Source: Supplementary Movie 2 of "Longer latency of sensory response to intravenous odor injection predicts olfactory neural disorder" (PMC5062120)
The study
The authors inject an odorant, prosultiamine, into the bloodstream of anaesthetised adult mice and image the activity of olfactory sensory neuron axon terminals in the olfactory bulb, in normal mice and in models of smell disorders.

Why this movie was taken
It belongs to the nasal blockage model. A glue-filled silicon tube in one nostril blocks airflow through it. The mice are heterozygous OMP-synaptopHluorin knock-ins; the green signal reports synaptic activity of the sensory axon terminals in glomeruli (brighter with more activity). Confocal view of the dorsal surface of both bulbs, labelled Occluded (left) and Open (right); caudal is up, lateral is outward. Arrowheads mark glomeruli chosen by the authors. Prosultiamine (0.5 mg) is given through the tail vein over 10 s; the injection time within the movie is not stated. Images were acquired at two per second; the printed clock runs from 0 to 329 s over 314 movie frames. No scale bar.

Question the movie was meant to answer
Does green fluorescence in the glomeruli change over the recording, and how do timing, size and duration of any change compare between the two sides?

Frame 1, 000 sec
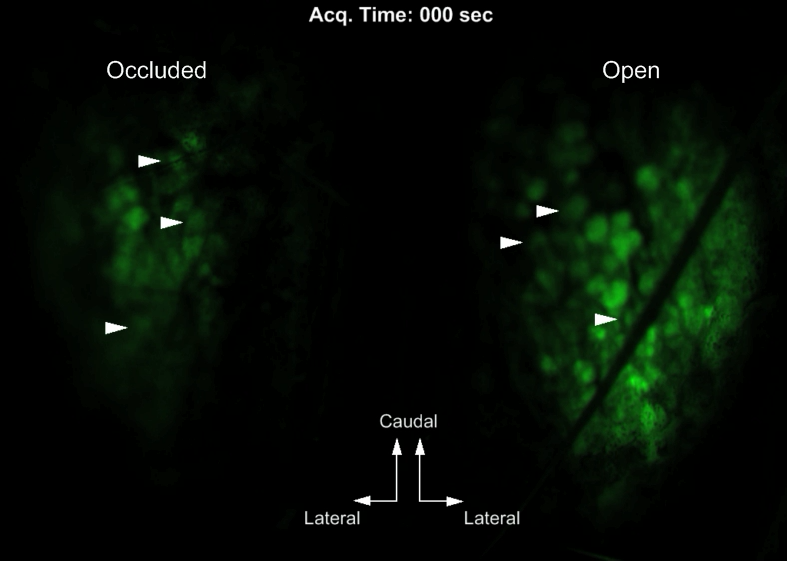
Olfactory sensory neurons in the nasal lining send their axons to the bulb, where axons of neurons sharing an odorant receptor converge on the same glomeruli and release glutamate onto mitral, tufted and periglomerular cells. SynaptopHluorin sits inside their synaptic vesicles, where acid quenches it. Vesicle fusion exposes it to neutral fluid and it brightens, and retrieval and reacidification dim it again, so it tracks release more slowly than the spikes do.

Odorant normally reaches the cilia in inhaled air. From a tail vein, prosultiamine or its volatile products could enter the nose in exhaled breath or cross from mucosal capillaries. Blocking one nostril's airflow while both sides share a circulation should help separate these routes.

This first frame gives the resting pattern, presumably before any odorant arrives. Round glomeruli already glow at differing levels on both sides, from reporter at the terminal surface and ongoing release, so brightness alone is not an odour response. The arrowheaded glomeruli are among the dimmer ones. The occluded bulb is dimmer overall, perhaps because terminals deprived of airflow release less, but reporter level, bulb depth or optical access could also explain it. Each side must therefore be judged against its own baseline.

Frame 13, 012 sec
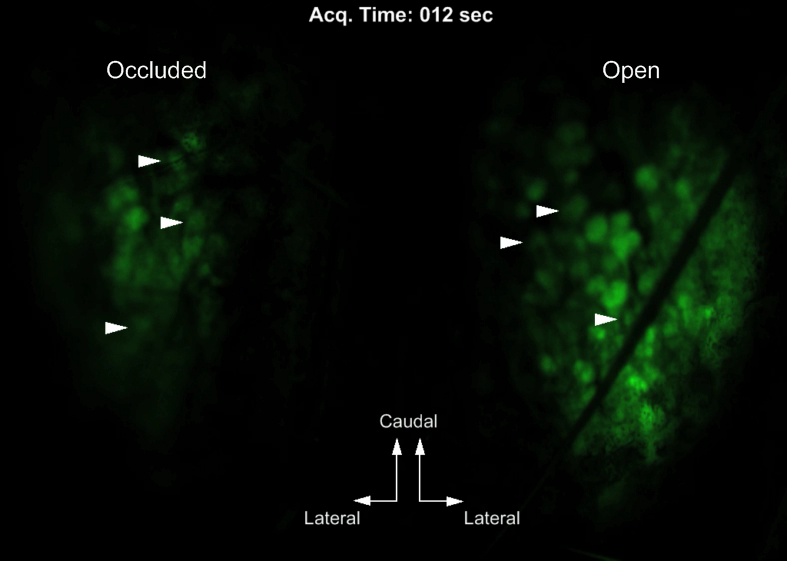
The sensory terminals on both sides stay at rest over these 12 seconds. No glomerulus, arrowheaded or not, brightens beyond the flicker between neighbouring frames, and the bright and dim glomeruli keep their ranking in each bulb. Vesicle fusion and retrieval therefore appear roughly balanced, so the reporter exposed at the terminal surface stays nearly constant. If anything, the open bulb dims very slightly and fairly evenly, which fits mild bleaching of surface reporter better than a receptor-specific fall in release.

Breathing must be moving air through the open nostril, yet no glomerulus there pulses visibly. Slow vesicle retrieval would smooth out sniff-locked release, and two images per second would sample it poorly, so this does not rule such release out. Either prosultiamine has not been injected yet, or it has not reached the cilia at an effective concentration. This stretch gives each side a steady baseline for judging any later response.

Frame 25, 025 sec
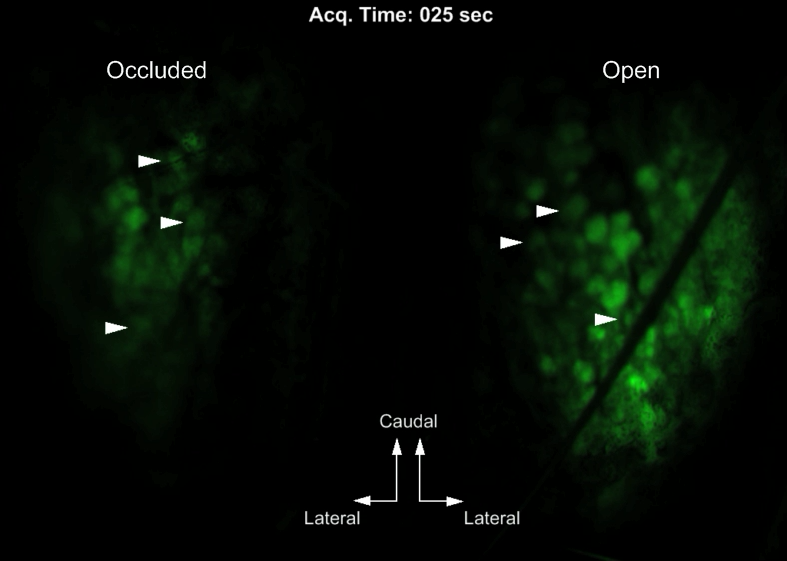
The sensory terminals in both bulbs are still at rest at 25 s. No arrowheaded glomerulus brightens on either side, and the brightest clusters of the open bulb keep their rank among their neighbours, so vesicle fusion and retrieval still appear balanced. Both bulbs have dimmed evenly by about a further 2% since 12 s. Bleaching of surface reporter would do this, and so small a loss should not hide a sizeable rise.

The silence does not yet distinguish the airborne route from the blood-borne one, because both bulbs are equally quiet and the injection time is not given. Silence this long does not prove that the injection is still to come. In people, an intravenous prosultiamine injection is first smelled about 20 s after it starts (PMC11512881). Mouse circulation is faster, so here the delay would more probably reflect a later injection, or slow build-up at the cilia.

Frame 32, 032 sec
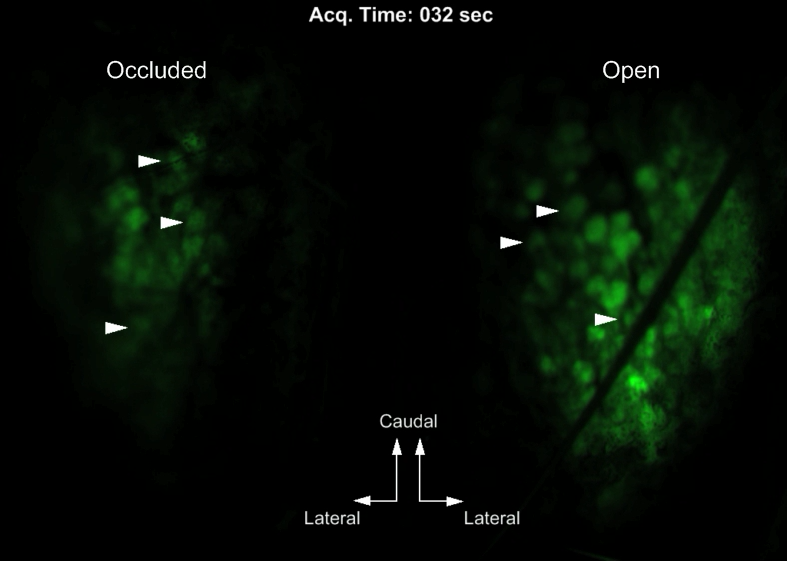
The first sensory terminals begin to release transmitter faster, in both bulbs, between about 26 and 30 s. By 32 s the more medial of the two caudal arrowheaded glomeruli in the open bulb is about 17% above rest, and the middle one in the occluded bulb about 14%. The rostral one in the open bulb is up by roughly 10% and the caudal one on each side by about 5%, while the rostral one in the occluded bulb has hardly moved. An unmarked neighbour on each side has already gained over 20%. The rise is hard to see by eye, but it climbs over successive frames while the tissue between glomeruli stays level, so vesicle fusion is now outpacing retrieval in particular glomeruli.

This selectivity points to receptors that detect prosultiamine or a product of it, and the stagger suggests that some receptor types reach threshold sooner as odorant builds up. The earliest glomeruli on the blocked side start within a few seconds of those on the open side, so airflow through that nostril is not needed to begin the response. Delivery from mucosal blood would explain this, but odorant in exhaled air entering from the back of the nose could too.

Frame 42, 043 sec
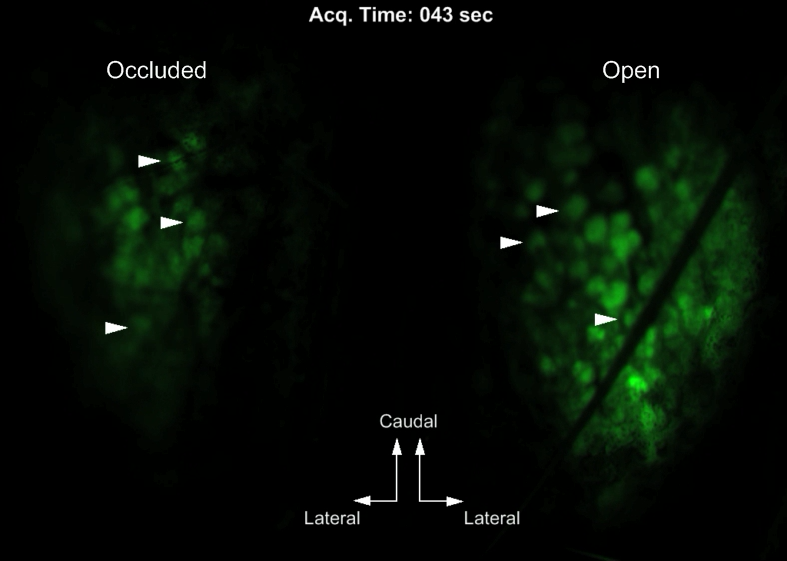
Release from selected sensory terminals is now climbing steeply in both bulbs. Between 32 and 43 s every arrowheaded glomerulus gains at roughly 15 to 25% of its resting brightness per 10 s. By 43 s the most caudal, middle and rostral ones of the occluded bulb are about 29, 35 and 18% above rest. In the open bulb the caudal and rostral ones are each up by nearly 30%, and the medial one by about 45%. The percentages describe brightness as displayed, so they may not equal the true fluorescence change. The very brightest resting clusters move by no more than a few percent, which argues against a change in illumination across the field.

In these glomeruli vesicle fusion is exceeding retrieval, so exposed synaptopHluorin accumulates, as expected while odorant builds up at the cilia. The rostral glomerulus of the occluded bulb trails the others, perhaps because its receptors are less sensitive or sit where odorant arrives later. The two sides overlap in level and slope, so blocking nasal airflow has not visibly delayed or slowed the rise. That fits delivery from mucosal capillaries, though entry from behind the nasal septum is not excluded.

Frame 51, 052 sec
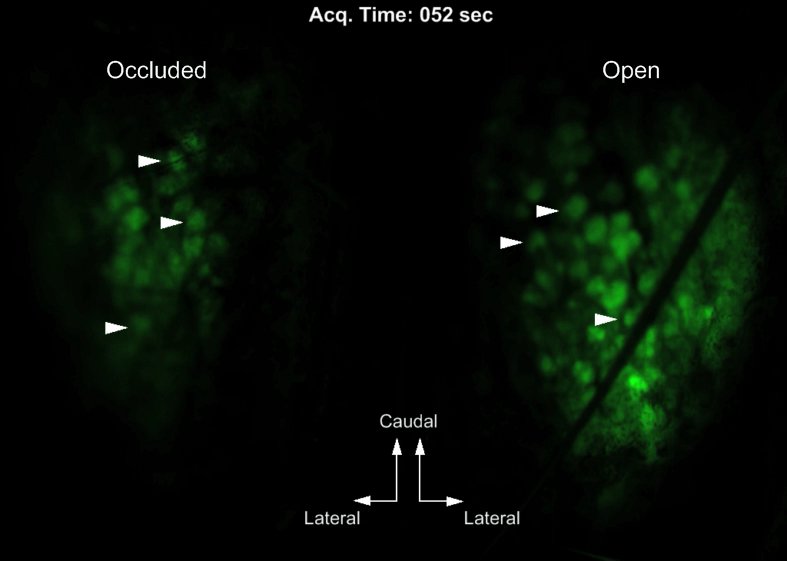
Sensory terminals in both bulbs keep releasing transmitter faster than they retrieve vesicles. By 52 s the arrowheaded glomeruli of the occluded bulb have reached about 35 to 46% above rest and those of the open bulb about 48 to 61%. Many unmarked glomeruli rise as well, while the brightest resting clusters stay nearly level, so the gain remains selective, as expected if only some receptor types detect the odorant.

The glomeruli do not share one time course. The middle arrowheaded glomerulus of the occluded bulb is already slowing, and the medial one of the open bulb is nearing a crest. One unmarked glomerulus in each bulb has crested at only about 20 to 25%, at 45 to 47 s. The rostral glomerulus on each side is still climbing steeply. Receptors that detect the odorant at lower concentration may respond and adapt sooner, while others are still being recruited. Different local arrival times in the nasal lining could do the same. The occluded side trails slightly in level, but its glomeruli started together with those of the open side within a few seconds, so the blockage has not prevented odorant from reaching the cilia.

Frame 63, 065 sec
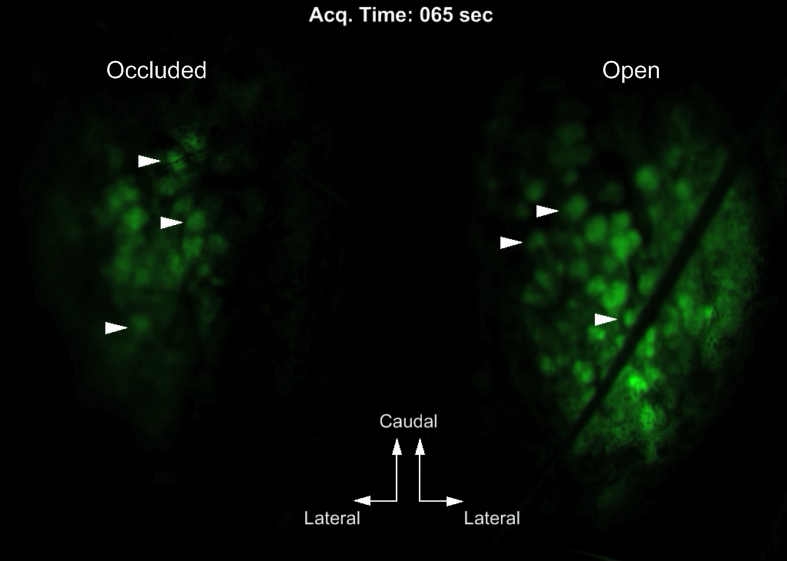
Release passes its crest in some glomeruli and still builds in others, with both patterns present in both bulbs. In the open bulb the medial arrowheaded glomerulus crests at about 55 s and the caudal one at about 60 s. In the occluded bulb the middle one levels off at about 63 s, near 50% above rest. The most caudal and rostral glomeruli of the occluded bulb reach about 61 and 56% by 65 s, and the rostral one of the open bulb about 67%, all still rising.

A crest means that retrieval and reacidification have caught up with fusion in those terminals. Their sensory neurons are probably adapting, or presynaptic inhibition in the glomerulus is holding release down, because neighbours are still being driven harder and odorant must therefore still be present. The division falls between glomeruli rather than between sides, so receptor type seems to matter more for timing than whether air flows through the nostril.

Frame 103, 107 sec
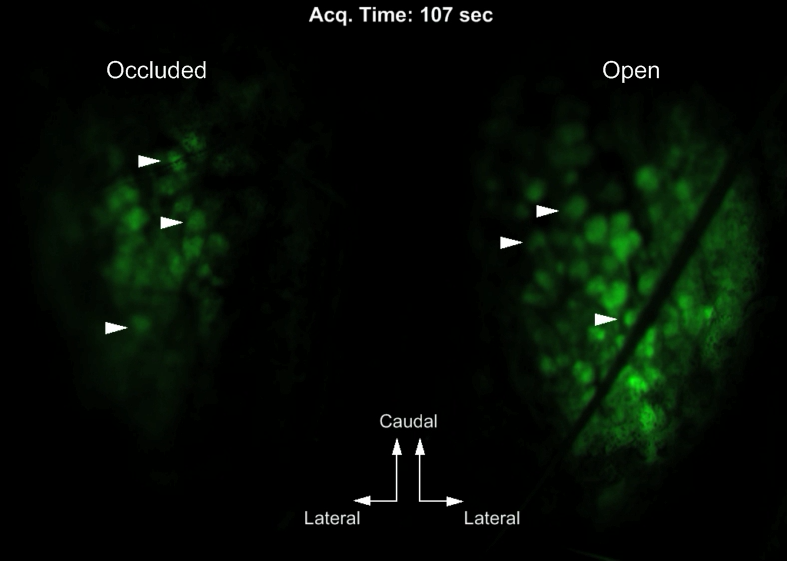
The response reaches its height in the later glomeruli and begins to decline in the earlier ones. In the occluded bulb the most caudal arrowheaded glomerulus peaks at about 80 s and the rostral one at about 85 s, both near 65% above rest. The rostral one of the open bulb peaks at about 88 s, near 75%. By 107 s the two caudal ones of the open bulb have slipped to about 40% and the middle one of the occluded bulb to about 40%, while the rostral one of the open bulb stays close to its maximum. The early unmarked glomerulus in each bulb has already lost more than half of its gain.

With odorant delivered as a single injection, release probably declines as prosultiamine or its products clear and the sensory neurons adapt. Slow vesicle retrieval stretches the fall. The sustained plateau of the rostral open glomerulus shows that at least some terminals are still strongly driven at 107 s, so adaptation, not only clearance, probably explains why others fade already. Peak sizes overlap between the bulbs. The blocked side therefore receives enough odorant to drive a response of comparable relative size, which fits supply through mucosal blood but does not exclude entry from the back of the nose.

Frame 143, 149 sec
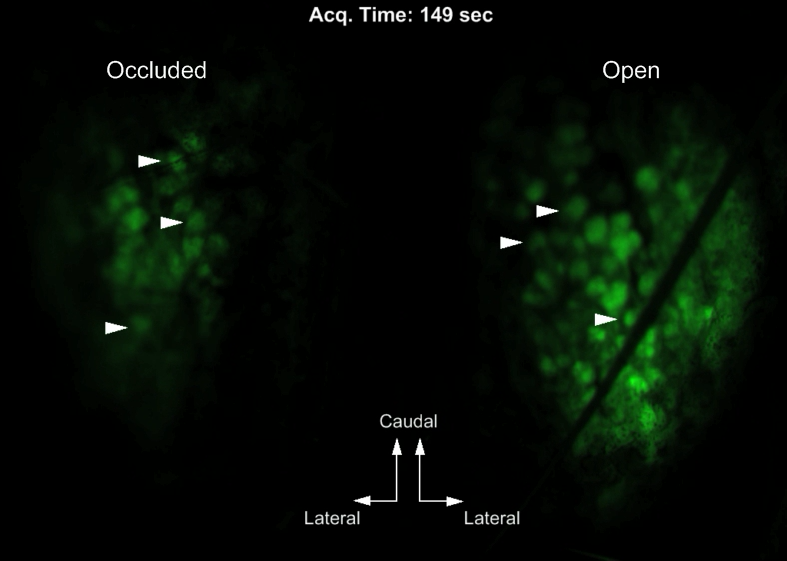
Release is subsiding in most responding terminals of both bulbs, gradually and at differing rates. From 107 to 149 s the occluded bulb's arrowheaded glomeruli fall from about 57, 40 and 61% above rest to about 44, 31 and 45%, from caudal to rostral. In the open bulb the medial glomerulus drops from about 40 to 30%. The caudal one barely declines from its 37%, and the rostral one eases only from about 72 to 67%. The tissue between glomeruli stays level, so this is a selective fall in release rather than bleaching.

The slow decline is unlikely to be set by vesicle retrieval alone. In other preparations exposed synaptopHluorin is cleared over tens of seconds, so fusion must still be elevated, probably because odorant continues to reach the cilia from a slowly falling blood level or from mucus and tissue stores. Two open-side glomeruli now hold a plateau while the marked occluded ones decline steadily. This might reflect continued sampling of odorant-bearing breath through the open nostril. With three marked glomeruli per side, differences between receptor types could equally explain it.

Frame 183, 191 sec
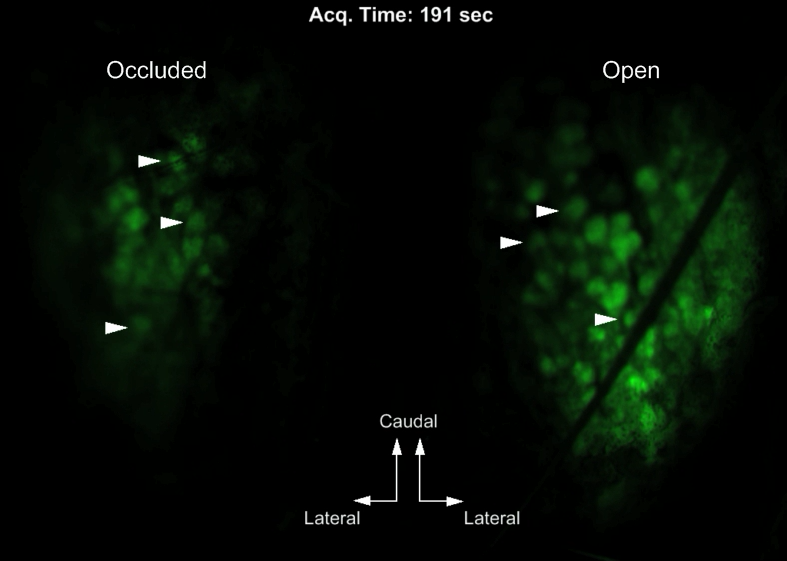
Release keeps falling toward rest in both bulbs. From 149 to 191 s the three arrowheaded glomeruli of the occluded bulb drop to about 34, 24 and 31% above rest, from caudal to rostral, and two of them have now lost half of their peak gain. In the open bulb the medial glomerulus, which had halved shortly before this stretch, reaches about 24%. The rostral one ends its plateau and falls fastest of all, from about 67 to 45%, while the caudal one lingers near 31%.

The rostral open glomerulus shows that strong drive can be held for over a minute and then subside. Odorant concentration has probably dropped below what nearly saturates its receptors, so its terminals now follow the decline that others began earlier. The bright non-responding clusters and the tissue between glomeruli hardly change, so bleaching cannot account for these falls. Both sides are in the same phase of recovery, and the spread among glomeruli within each bulb is as large as any difference between the bulbs.

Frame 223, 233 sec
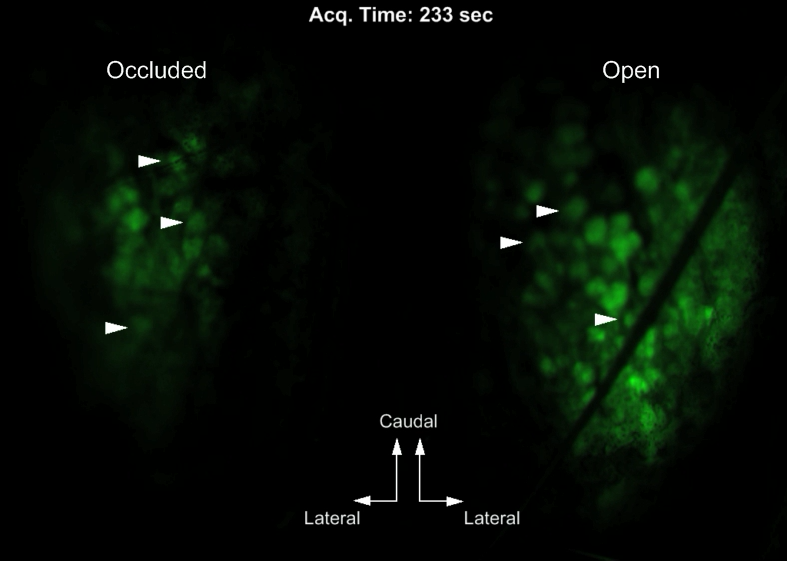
The sensory terminals of both bulbs continue to recover, with release nearing its resting rate. By 233 s the arrowheaded glomeruli have fallen to about 19 to 25% above rest in the occluded bulb and 16 to 25% in the open bulb. The rostral one of the open bulb drops most, from about 45%, and the caudal one there has finally left its plateau. During this stretch the last marked glomeruli pass half of their peak gain: the most caudal one of the occluded bulb at about 199 s, and the rostral and caudal ones of the open bulb at about 205 to 209 s.

Vesicle retrieval is therefore gradually clearing exposed synaptopHluorin as the odorant drive fades. Most marked glomeruli stayed above half of their maximum for roughly 130 to 170 s, far longer than the 10 s injection. Odorant must have lingered in blood, mucus or tissue, because one brief pulse of release should have cleared sooner. Most marked glomeruli on the blocked side fall within the same range as those on the open side, so stopping nasal airflow has not clearly shortened or prolonged the response.

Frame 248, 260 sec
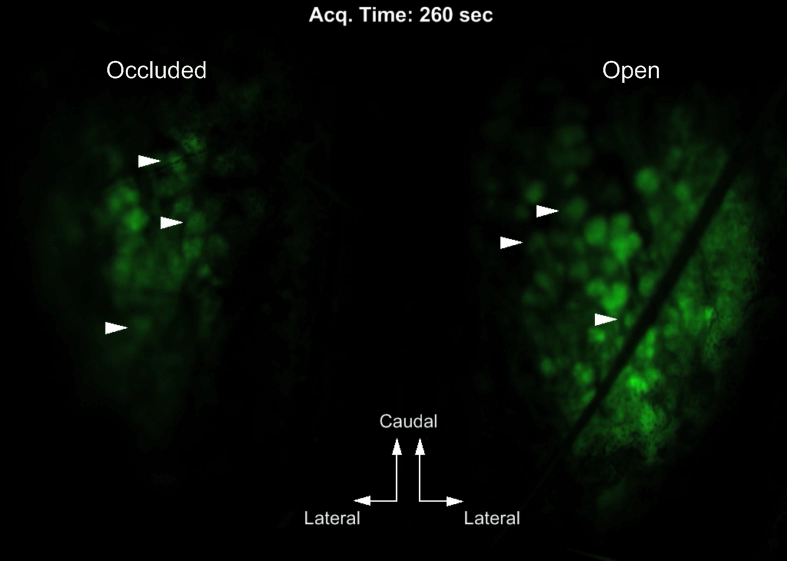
The last of the decline runs out in both bulbs. From 233 to 260 s the arrowheaded glomeruli ease to about 13 to 23% above rest in the occluded bulb and about 10 to 17% in the open bulb. The rostral one of the open bulb is still falling most visibly, while the most caudal one of the occluded bulb has almost levelled off. Such small steps are hard to see by eye, but they continue the trend of each glomerulus.

Fusion and retrieval are coming back into balance as the odorant drive fades. The remaining excess may mean that a trace of odorant still reaches the cilia, or that some synaptopHluorin stays at the terminal surface after prolonged release. The occluded bulb's slightly larger remainder should not be read as a longer response, because some of its bright glomeruli that rose little with the odorant have also gained slowly, by about 10%, as a slow change in focus could produce.

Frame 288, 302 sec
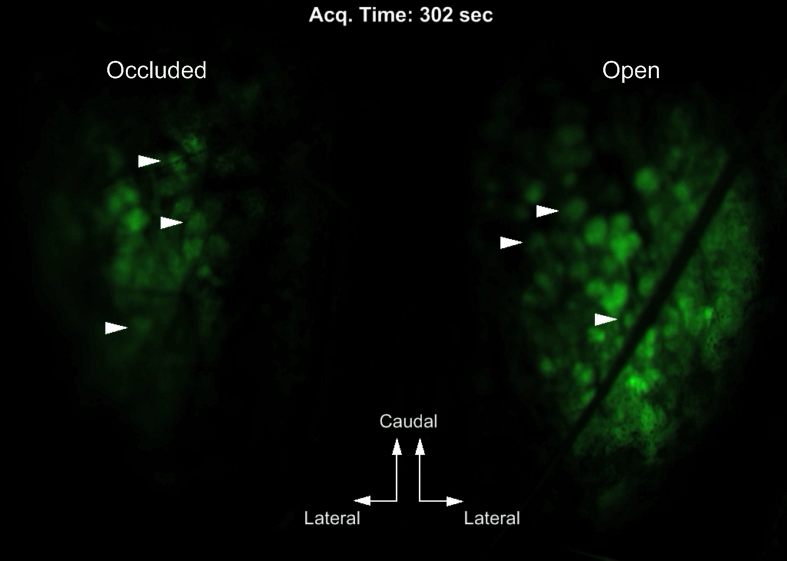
The sensory terminals in both bulbs have settled, and release no longer changes much from 260 to 302 s. The arrowheaded glomeruli of the occluded bulb hold about 13 to 23% above rest and those of the open bulb about 10 to 14%, with losses of no more than a few percent. The rostral one on each side still eases a little.

Fusion and retrieval are again balanced, close to but not quite at the level before the response. The small remainder could be weak, lasting release driven by traces of odorant, or reporter left at the terminal surface after minutes of activity. Some resting glomeruli in the occluded bulb also gain a few percent here, which suggests a slight focus shift, so part of the remainder on that side may not be release. Neither bulb shows a second rise, so there is no sign that odorant trapped behind the blockage is driving renewed activity.

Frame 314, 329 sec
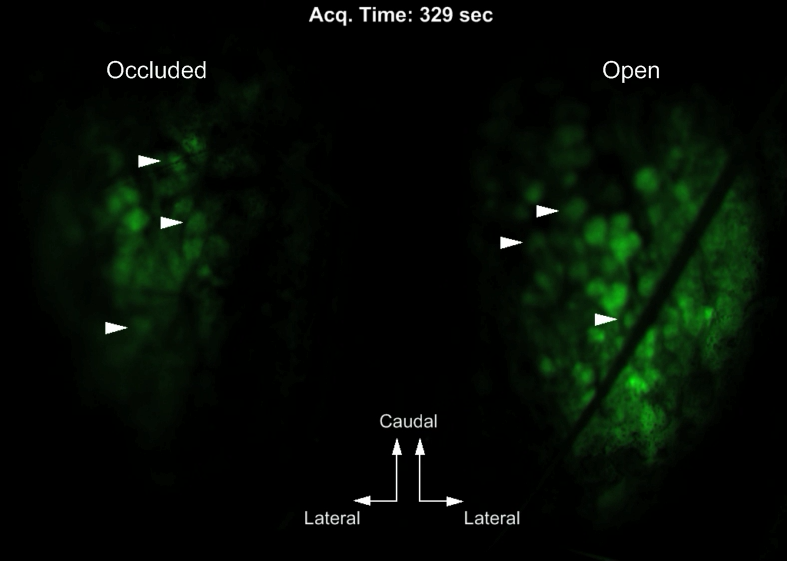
The sensory terminals in both bulbs end the recording nearly at rest, with vesicle fusion and retrieval balanced. From 302 to 329 s no arrowheaded glomerulus changes by more than about 2%, and the brightest clusters of the open bulb hold their rank. The marked glomeruli remain about 12 to 23% above their starting level in the occluded bulb and 10 to 13% in the open bulb, far below peaks of about 50 to 75%.

Across the whole recording, both sides show one slow, reversible response in selected glomeruli: onset near 30 s, peaks between about 55 and 90 s, and a decline over the next three minutes. Blocking the airflow of one nostril therefore did not prevent its sensory neurons from being stimulated. Supply through mucosal blood explains this most simply, but the movie does not show how odorant reached the cilia, and entry from the back of the nose remains possible. The lasting dimness of the occluded bulb is a difference in resting signal, not evidence of a weaker odour response.

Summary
Olfactory sensory neurons sharing a receptor converge on the same glomeruli. SynaptopHluorin brightens there when vesicle fusion outpaces retrieval and dims as vesicles reacidify. Both bulbs are quiet for about 26 s apart from a slight, even dimming. Selected glomeruli on both sides then brighten, starting near 30 s and climbing by roughly 15 to 25% of their resting level per 10 s. The six arrowheaded glomeruli peak 50 to 75% above rest between about 55 and 90 s. They lose half of that gain between about 140 and 210 s, level off by about 260 s and end 10 to 23% above their starting brightness. Tissue between glomeruli stays within about 2%, so neither illumination nor bleaching explains the response. The injection time remains unknown.

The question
Yes: fluorescence changes on both sides, with similar timing. Onset is near 28 to 30 s in both bulbs, with median difference about 1 s and uncertainty of a few seconds. Marked glomeruli peak at about 62 to 85 s (occluded) and 55 to 88 s (open). Across all clear responders, median half-decay is about 187 s (occluded) and 194 s (open), and the signal stays above half-maximum for about 144 and 151 s. These differences are within the scatter among glomeruli. Marked peaks are +50 to +66% (occluded) and +54 to +75% (open). Across clear responders the median relative rise is larger on the occluded side, about 46% against 28%, but it starts from a dimmer rest and the difference shrinks when weaker responders are included. The absolute rise is similar. Sizes refer to displayed brightness in one mouse.

Blockage therefore neither abolished nor clearly delayed the response. This supports blood-borne delivery, but does not exclude odorant entering from the back of the nose. In mice, stimulation from that direction works, though more weakly and slowly than inhaled odour (PMC3626767).

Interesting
1. Responding glomeruli follow different time courses within each bulb. One unmarked glomerulus per side starts by about 30 s, peaks at about 45 s with only a 20 to 30% gain and is half recovered by about 90 s, while the rostral marked glomerulus of the open bulb holds a plateau until about 150 s. The early pair may carry a sensitive, strongly adapting receptor, possibly the same one on both sides. Confidence is high for the diversity and low for shared identity. Graded doses, and receptor-tagged glomeruli, would test this.

2. Some open-side glomeruli hold a plateau from about 107 to 177 s, whereas the marked occluded ones decline steadily. Breathing through the open nostril might keep supplying exhaled odorant. Confidence is low, because a few unmarked occluded glomeruli also stay high. Repeating with the blocked side swapped, or bypassing the nose with a tracheal tube, would separate airflow from receptor type.

3. The occluded bulb is dimmer throughout, yet its terminals respond strongly. Reduced airflow may lower resting release or reporter expression, but imaging depth could also explain it. The difference is clear, its cause is not. Imaging the same bulbs before and after blockage, with reporter staining, would help.

